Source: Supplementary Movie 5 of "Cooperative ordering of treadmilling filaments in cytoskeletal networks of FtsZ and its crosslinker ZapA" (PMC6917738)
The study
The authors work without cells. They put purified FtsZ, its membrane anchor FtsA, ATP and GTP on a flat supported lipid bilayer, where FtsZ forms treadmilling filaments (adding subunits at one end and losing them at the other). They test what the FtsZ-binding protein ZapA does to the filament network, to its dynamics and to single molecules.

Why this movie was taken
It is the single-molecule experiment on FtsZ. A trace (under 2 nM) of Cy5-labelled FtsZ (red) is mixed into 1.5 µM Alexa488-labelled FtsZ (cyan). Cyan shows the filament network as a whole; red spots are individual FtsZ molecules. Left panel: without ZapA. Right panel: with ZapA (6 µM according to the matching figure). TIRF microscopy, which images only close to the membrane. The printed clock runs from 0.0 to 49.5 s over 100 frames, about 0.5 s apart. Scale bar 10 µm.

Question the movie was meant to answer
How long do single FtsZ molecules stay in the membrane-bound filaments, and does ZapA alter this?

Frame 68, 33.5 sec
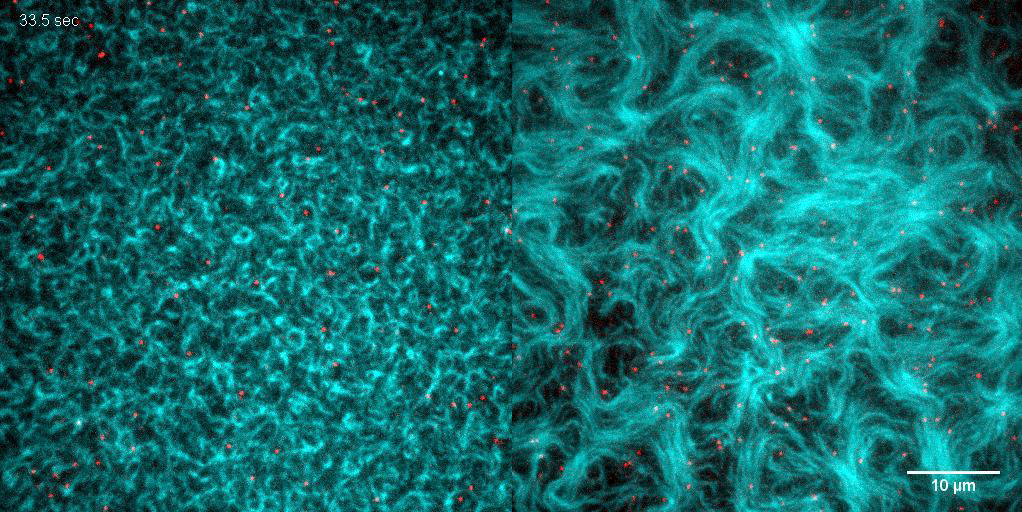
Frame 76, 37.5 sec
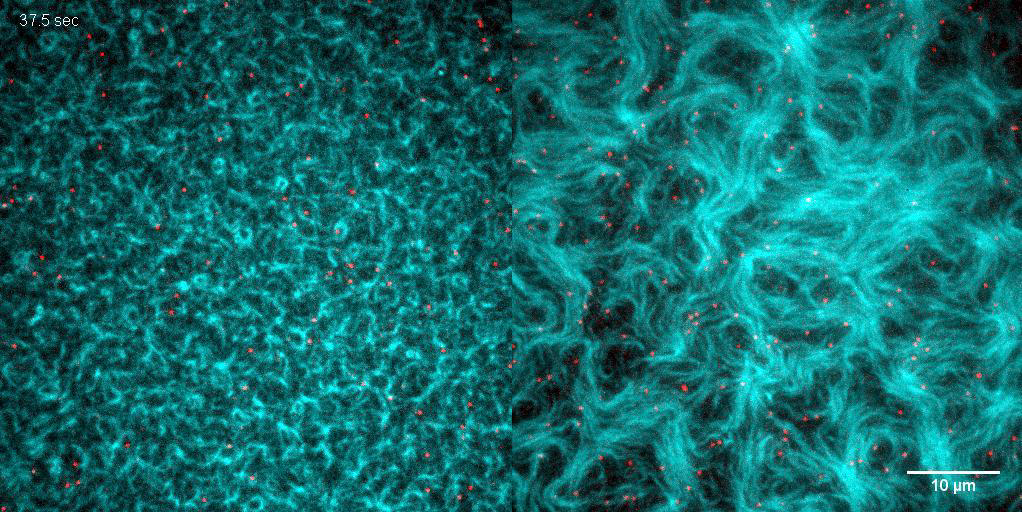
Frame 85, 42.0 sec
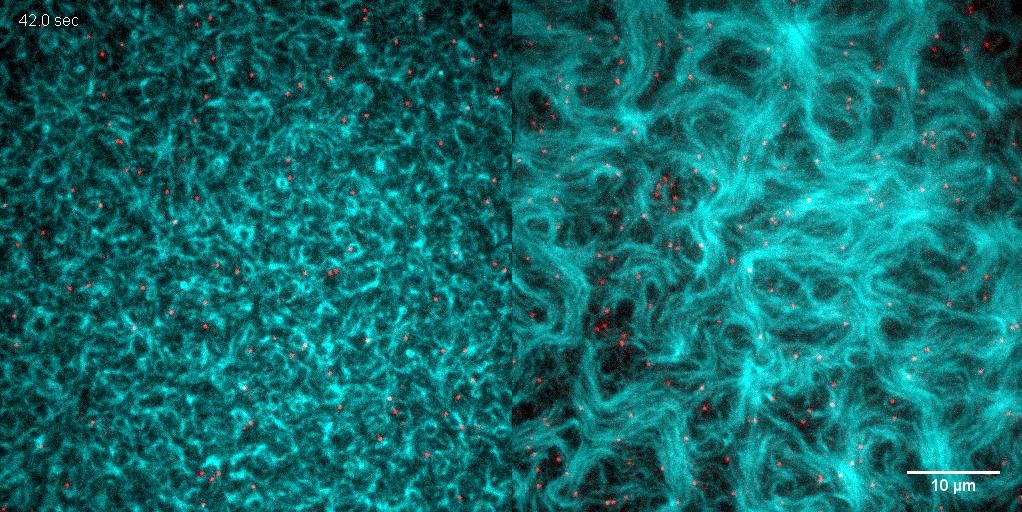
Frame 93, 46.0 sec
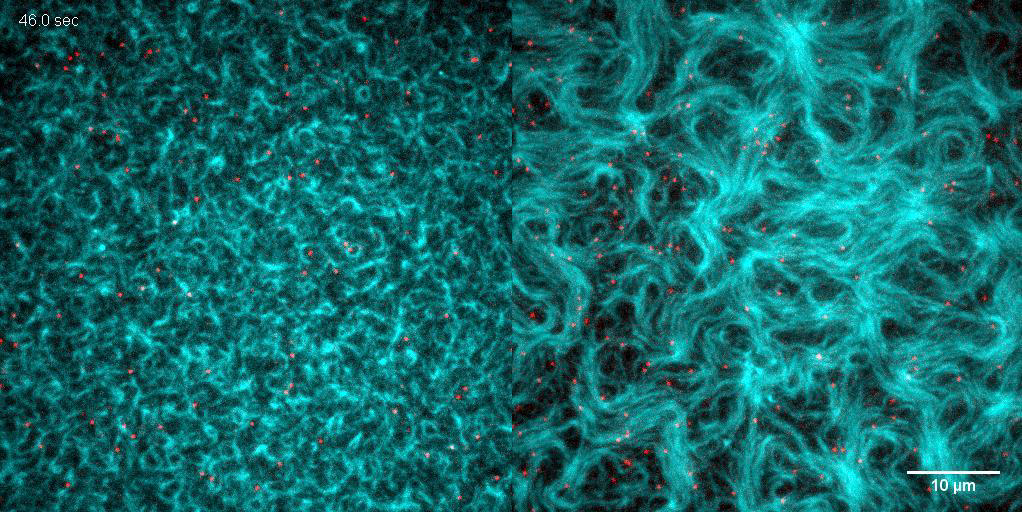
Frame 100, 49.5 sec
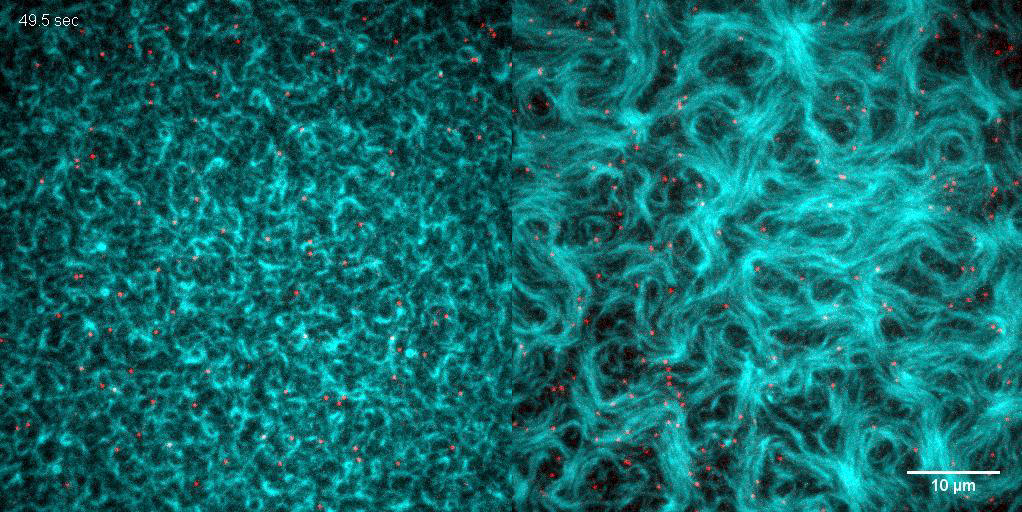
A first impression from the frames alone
One FtsZ assembly seems to go from hook to oval ring to filled compact body to comma, at one fixed site. Frames: at 32.5-33.5 s a bright hook is present, with a Cy5-FtsZ molecule at or near its end. By 35.0 s an oval closed ring occupies the same place and a labelled molecule is still at that edge. The ring becomes rounder and smaller from 36.5 to 42.0 s, its centre fills in at about 43.5-45.0 s, and from 46.5 to 49.5 s it is a comma with a tail. The notes record ring closure and ring opening, but not loss of the centre followed by a tailed body. Inference: the closed path may shorten or wind more tightly as subunits turn over until the hole closes, then reopen at one point. Added filaments filling the centre, or a second filament crossing the ring, are alternatives. The sheets skip frames, and focus sharpens or drifts late in the movie, so continuity and filling both need checking.

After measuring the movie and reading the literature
FtsZ ring dims, then one side brightens
In a cell-free network of the bacterial division protein FtsZ, one small ring lost material as it shrank, then gained new material along its upper side, probably from a neighbouring filament, so it did not simply wind itself shut.

Two tests limit what can be said. The map of added signal puts most of the gain on the ring itself and not outside it, which weakens the idea of an arriving filament. And no test in a single-colour TIRF movie can tell a crossing filament from a joining one.

Without ZapA, FtsZ forms a restless mesh in which small rings come and go. The first reader proposed that one ring tightens until its hole shuts and then reopens as a comma. I followed that one site in every frame. The sequence of shapes is there: hook, oval, smaller ring or arc, bright compact body, tailed comma. Drift and loss of focus do not explain it. But it does not begin as a hook, since a faint ring precedes it. Complete filling is not shown either: the centre brightens by 15-18 levels, yet a shallow dark basin remains until about f92. That basin is weak evidence, because it is shallower than at a typical mesh site and vanishes at some frames when a ring is visible.

The signal speaks most clearly. From f72 to f84 area and signal both halved, so the ring was losing polymer, not packing the same amount tighter. From f84 to f90 the signal nearly doubled. The gain lay on the upper side, with a short-lived extension to the north-east and later a tail to the south-west. My preferred reading, at about 55%, is that a neighbouring filament overlapped or joined the upper arc. Simple accumulation on the existing arc is the main rival, at 25%. Points along the north-east, west and south-west peak in order, which 48 of 3,000 random placements also do, none with this amplitude; but I chose the points after seeing the event, and one south-west point rose early.

One site in Movie 2 looks similar. In the automated census 12 of 153, 1 of 106 and 6 of 238 ring endings had a bright centre, and 2, 0 and 2 shrank first; it misses this faint ring. A brightness rise of this size is ordinary in the mesh.

The source reports transient rings without ZapA (Fig. 3a). The nearest paper I opened, PMC5979038, says small closed filaments open, fuse with neighbours or close back. What is left is one described example.

Side issue: the cyan network changes per frame about as fast as the paper's 1.8 s movies, though the clock says 0.5 s, while Cy5 dwell fits the clock better. Unresolved; times in seconds are uncertain.

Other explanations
1. New FtsZ accumulates on the existing ring or arc, with no separate filament: about 25%. For: gain is largest within 8 px of the centre; the top arc is present throughout. Against: a north-east extension outside the ring appears and vanishes with the gain.
2. The closed path tightens until the hole shuts, then reopens at one point (the reader's inference): about 7%. For: area shrinks before the bright stage; the centre does brighten by 15-18 levels. Against: signal halves with area instead of concentrating, then doubles, so the compact body is mostly added material.
3. Replacement by an unrelated assembly at the same place: about 8%. For: much of the final signal is new. Against: the top arc is 80-150 levels above background throughout f58-100.
4. Focus or display artefact: about 3%. Against: steady sharpness and drift; ring B keeps its hole at the same frames.

Timing caveat, unresolved: the left network decorrelates per frame like the 1.8 s/frame Movie 2 and faster than Movie 1 (lag 8 frames: 0.48, 0.57, 0.75). At equal clock time it is far faster (0.70 at 2 s against 0.97 at 1.8 s). Either the 0.5 s clock does not apply to cyan or this sample is more dynamic. Cy5 tracks average 8.8 frames: 4.4 s at 0.5 s per frame, 16 s at 1.8 s; the paper's 6.6 s is nearer the printed clock.

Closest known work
Nearest: PMC5979038 (opened in passages), FtsZ-YFP-mts without FtsA. Small closed structures are 'highly unstable: Closed filaments were able to open, to fuse with adjacent filaments, or to close back'. Same: closing, opening, fusion with neighbours. Different: no FtsA, images every 10 s, no per-ring signal measurement in the passages read.
PMC10709145 (opened in passages): FtsZ with FtsA; STED shows rings and bands made of many transiently interacting filaments. No single hook-to-comma sequence in the passages read.
PMC6917738 (source, opened): transient rings, Fig. 3a.
PMC6016244, PMC7320174 (abstracts in search only): dynamic FtsZ rings or vortices.
Left as new: only the frame-by-frame account of 1 event, with its signal.

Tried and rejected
Centroid-following radial profile: rejected for site A, because the bright arc pulled the centroid off the hole. It would have reported a filled centre at f63-77 as well as at f92-96, so it cannot show filling. Free ring search: jumps to a neighbouring mesh after f92; its site scores (s20 1-25, mostly below the random median of 22) do not single out site A. Basin depth: used, but fails on visible ring C at several frames. Ring census: misses site A. My earlier statement that the gain starts outside the ring was tested in a check and narrowed: only the north-east extension is outside. First autocorrelation run failed on memory; redone.

